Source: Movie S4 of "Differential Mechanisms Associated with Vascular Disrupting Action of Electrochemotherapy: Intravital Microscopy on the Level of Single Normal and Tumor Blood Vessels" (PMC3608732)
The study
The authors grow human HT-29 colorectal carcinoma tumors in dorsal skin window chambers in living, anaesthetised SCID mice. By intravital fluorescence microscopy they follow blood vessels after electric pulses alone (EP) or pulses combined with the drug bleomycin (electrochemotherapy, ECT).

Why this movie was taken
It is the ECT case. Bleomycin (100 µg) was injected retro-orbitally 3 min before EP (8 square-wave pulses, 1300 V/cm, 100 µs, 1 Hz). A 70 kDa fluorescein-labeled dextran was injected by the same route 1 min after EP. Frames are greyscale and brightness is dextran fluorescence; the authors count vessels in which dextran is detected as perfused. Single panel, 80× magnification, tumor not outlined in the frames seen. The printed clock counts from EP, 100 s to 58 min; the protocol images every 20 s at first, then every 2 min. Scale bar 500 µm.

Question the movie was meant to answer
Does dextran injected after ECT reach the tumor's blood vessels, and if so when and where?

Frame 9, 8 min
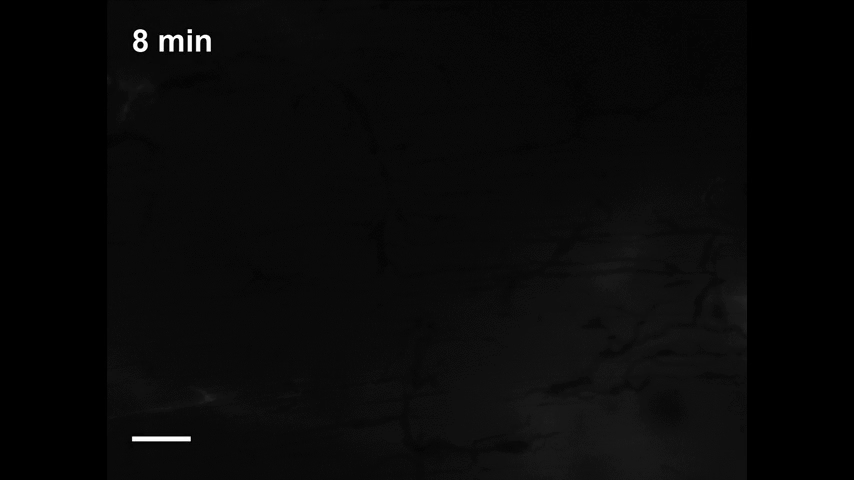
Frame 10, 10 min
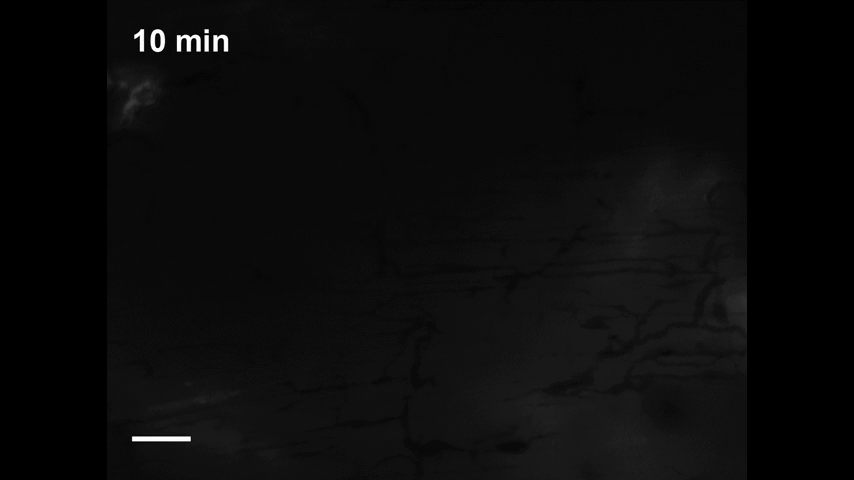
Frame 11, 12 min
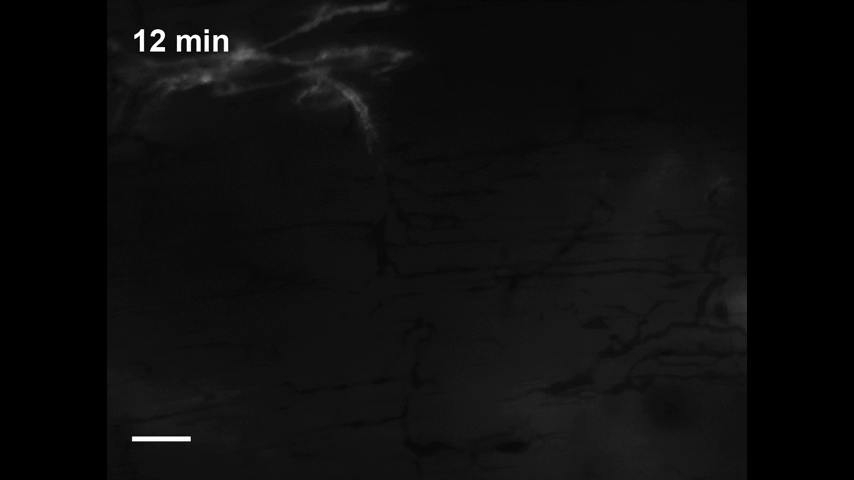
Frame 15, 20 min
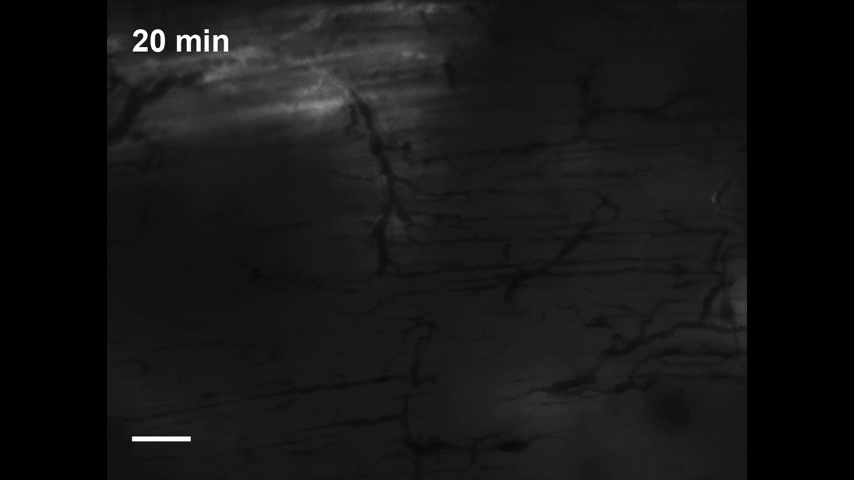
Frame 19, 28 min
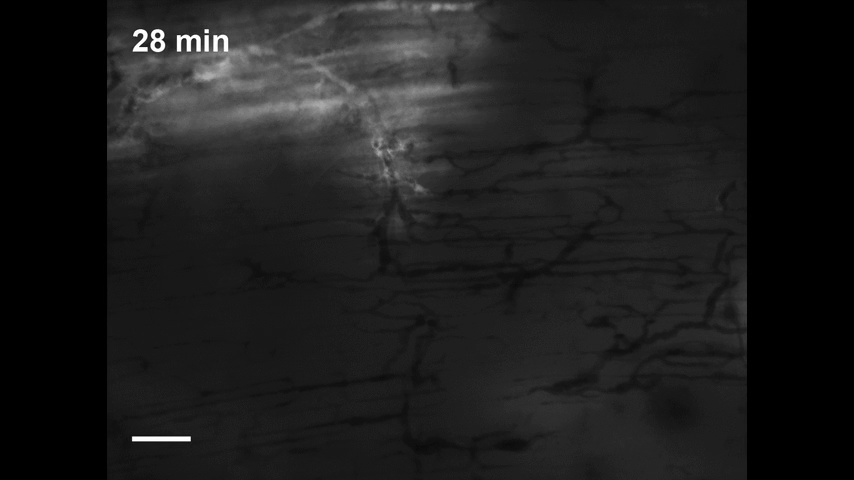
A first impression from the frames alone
Glow around the fork fades within minutes, while glow higher up lasts most of an hour. Seen: at 14 min a bright ragged halo surrounds the lower curved vessel and both fork limbs. It is weaker at 16 and 18 min and mostly gone by 20 min, while the streaked band beside the upper vessel stays bright to 58 min. Known: 70 kDa dextran free in tissue should disperse slowly. Inference: the two glows may differ. The fork halo may be mostly tracer in small side capillaries that then emptied, or dextran carried off along the fibres, and only the upper band may be trapped extravasate. This weakens the notes' single-leak explanation, in which dextran clears slowly from tissue without flow.

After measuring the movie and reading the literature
Glow by small vessel flattens, then slowly thins
The glow around a small forked vessel did not simply vanish: it first widened sideways and then slowly lost contrast, while the glow higher up kept growing beside vessels that stayed lit with dye.

The claim was that the glow around the fork fades within minutes while a glow higher up lasts most of an hour, so that the two may differ in kind. This is one vessel in one movie, and none of the five other movies opened gives a matched case.

The fade is real as lost contrast. Excess signal in the fork crotch halves from 14 to 20 min. But raw light mostly does not fall beside the vessel: it holds or rises in 14 of 20 inner strips and 20 of 20 outer strips. Part of the impression comes from a flattened peak on a brightening background.

I tested spreading against fading. Between 14 and 16 min, widening beats pure fading in 10 of 10 row bands, and the same test returns no widening on 10 of 10 synthetic fades. This is the firm part. Later the case weakens. From 16 to 20 min the advantage is slight and most bands lose 11-40% in scale. After the second refill, from 30 to 36 min, fading without widening is enough in 10 of 10 bands. A fixed baseline shows 36% loss by 20 min, whereas a fitted baseline shows none. So early spread is supported, dispersal as the whole cause is not, and some removal or movement in depth is likely.

Emptying capillaries contribute. One side capillary loses about 80% in four minutes and bright threads fade. Yet flank excess beside the lower vessel is higher at 20 than at 14 min (x1.24 and x1.32), which resolved capillaries do not explain. Without a vessel label, unresolved ones cannot be excluded.

The upper band is not a fair comparison for clearance. It gains signal until 34-36 min and its trunk and branch stay lit to about 46 min, while the fork's contrast falls from 14 min. Longer supply is the simplest reason for its persistence. It does decay more slowly afterwards: x0.75-0.82 from 38 to 58 min against x0.34-0.54 beside the lower vessel. Trapping is therefore neither shown nor excluded.

Exposure change is unlikely since axis and flanks move oppositely in the same frames. No speed is quoted because movie and figure scale bars disagree by about twofold for the control field.

The paper, read to the end with all seven figures, reports transient reperfusion and leak from surrounding vessels but not this halo. The nearest opened work models dextran leak after electric pulses as wall and tissue transport. What remains is a small local example of a known process.

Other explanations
(1) Fine side capillaries that emptied, as main cause: about 15%. For: bright threads fade (fine-contrast p99 22.2 to 10.5); one capillary empties. Against: the capillary is down about 80% by 18 min while flank excess beside the lower vessel is x1.24 and x1.32 from 14 to 20 min. Capillaries too fine to resolve remain untested.
(2) Removal from the plane (drainage, uptake, depth) as main cause: about 15%. For: 16-20 min scaling 0.60-0.89 in 8/10 bands, pure fading in 10/10 bands at 30-36 min, fixed-baseline loss 36% by 20 min. Against: cannot give the 14-16 min widening (10/10), and free-baseline mass is level.
(3) Exposure, focus or display change: about 5%. For: frame mean flat and halo dips from 20 to 22 min. Against: opposite changes in one frame from 14 to 20 min; focus blur would also blur the dark vessels, which stay sharp.
(4) Bleaching: very unlikely, since the brighter band rises.
(5) Difference in tissue binding or trapping: not excluded. For: band decays slower from 38 to 58 min. Against: supply and patch size also differ.

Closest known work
Nearest opened: PMC4368817 (passages). Same: 70 kDa dextran leaking after electric pulses in mouse skin, treated as transport through wall and interstitium, with convection acknowledged as unknown. Differs: model of idealised capillaries, no single-vessel halo, no bleomycin.
PMC3464392 (opened at passages), same group: vascular lock about 10 min, leak from about 6 min, rise for 8 min then plateau. Differs: skin, no tumor, no spatial spread.
PMC2361464 and PMC3315578: abstracts only; ECT vascular disruption, and dextran movement in chick embryo tumors.
Left as new: one local example of a leaked patch that widens for about two minutes and then loses contrast beside a longer-fed patch. Searches for directional dextran spread gave no direct match, which is weak evidence of absence.

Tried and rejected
Dropped from the first version: that the spread happens twice (second filling shows fading without widening, 10/10 bands); that little dye is lost (fixed-baseline loss 36% by 20 min); spread along the fibres as distinct from other directions (band edge across the fibres hardly moves, a check, but source and supply differ). A diffusion coefficient (2.4-2.8 px2/s): rests on unstable late widths and an uncertain scale. Gaussian fits after 24 min: unstable. Local-loss map across movies: flags lumens and S2's 48 h frame, not a replication test.

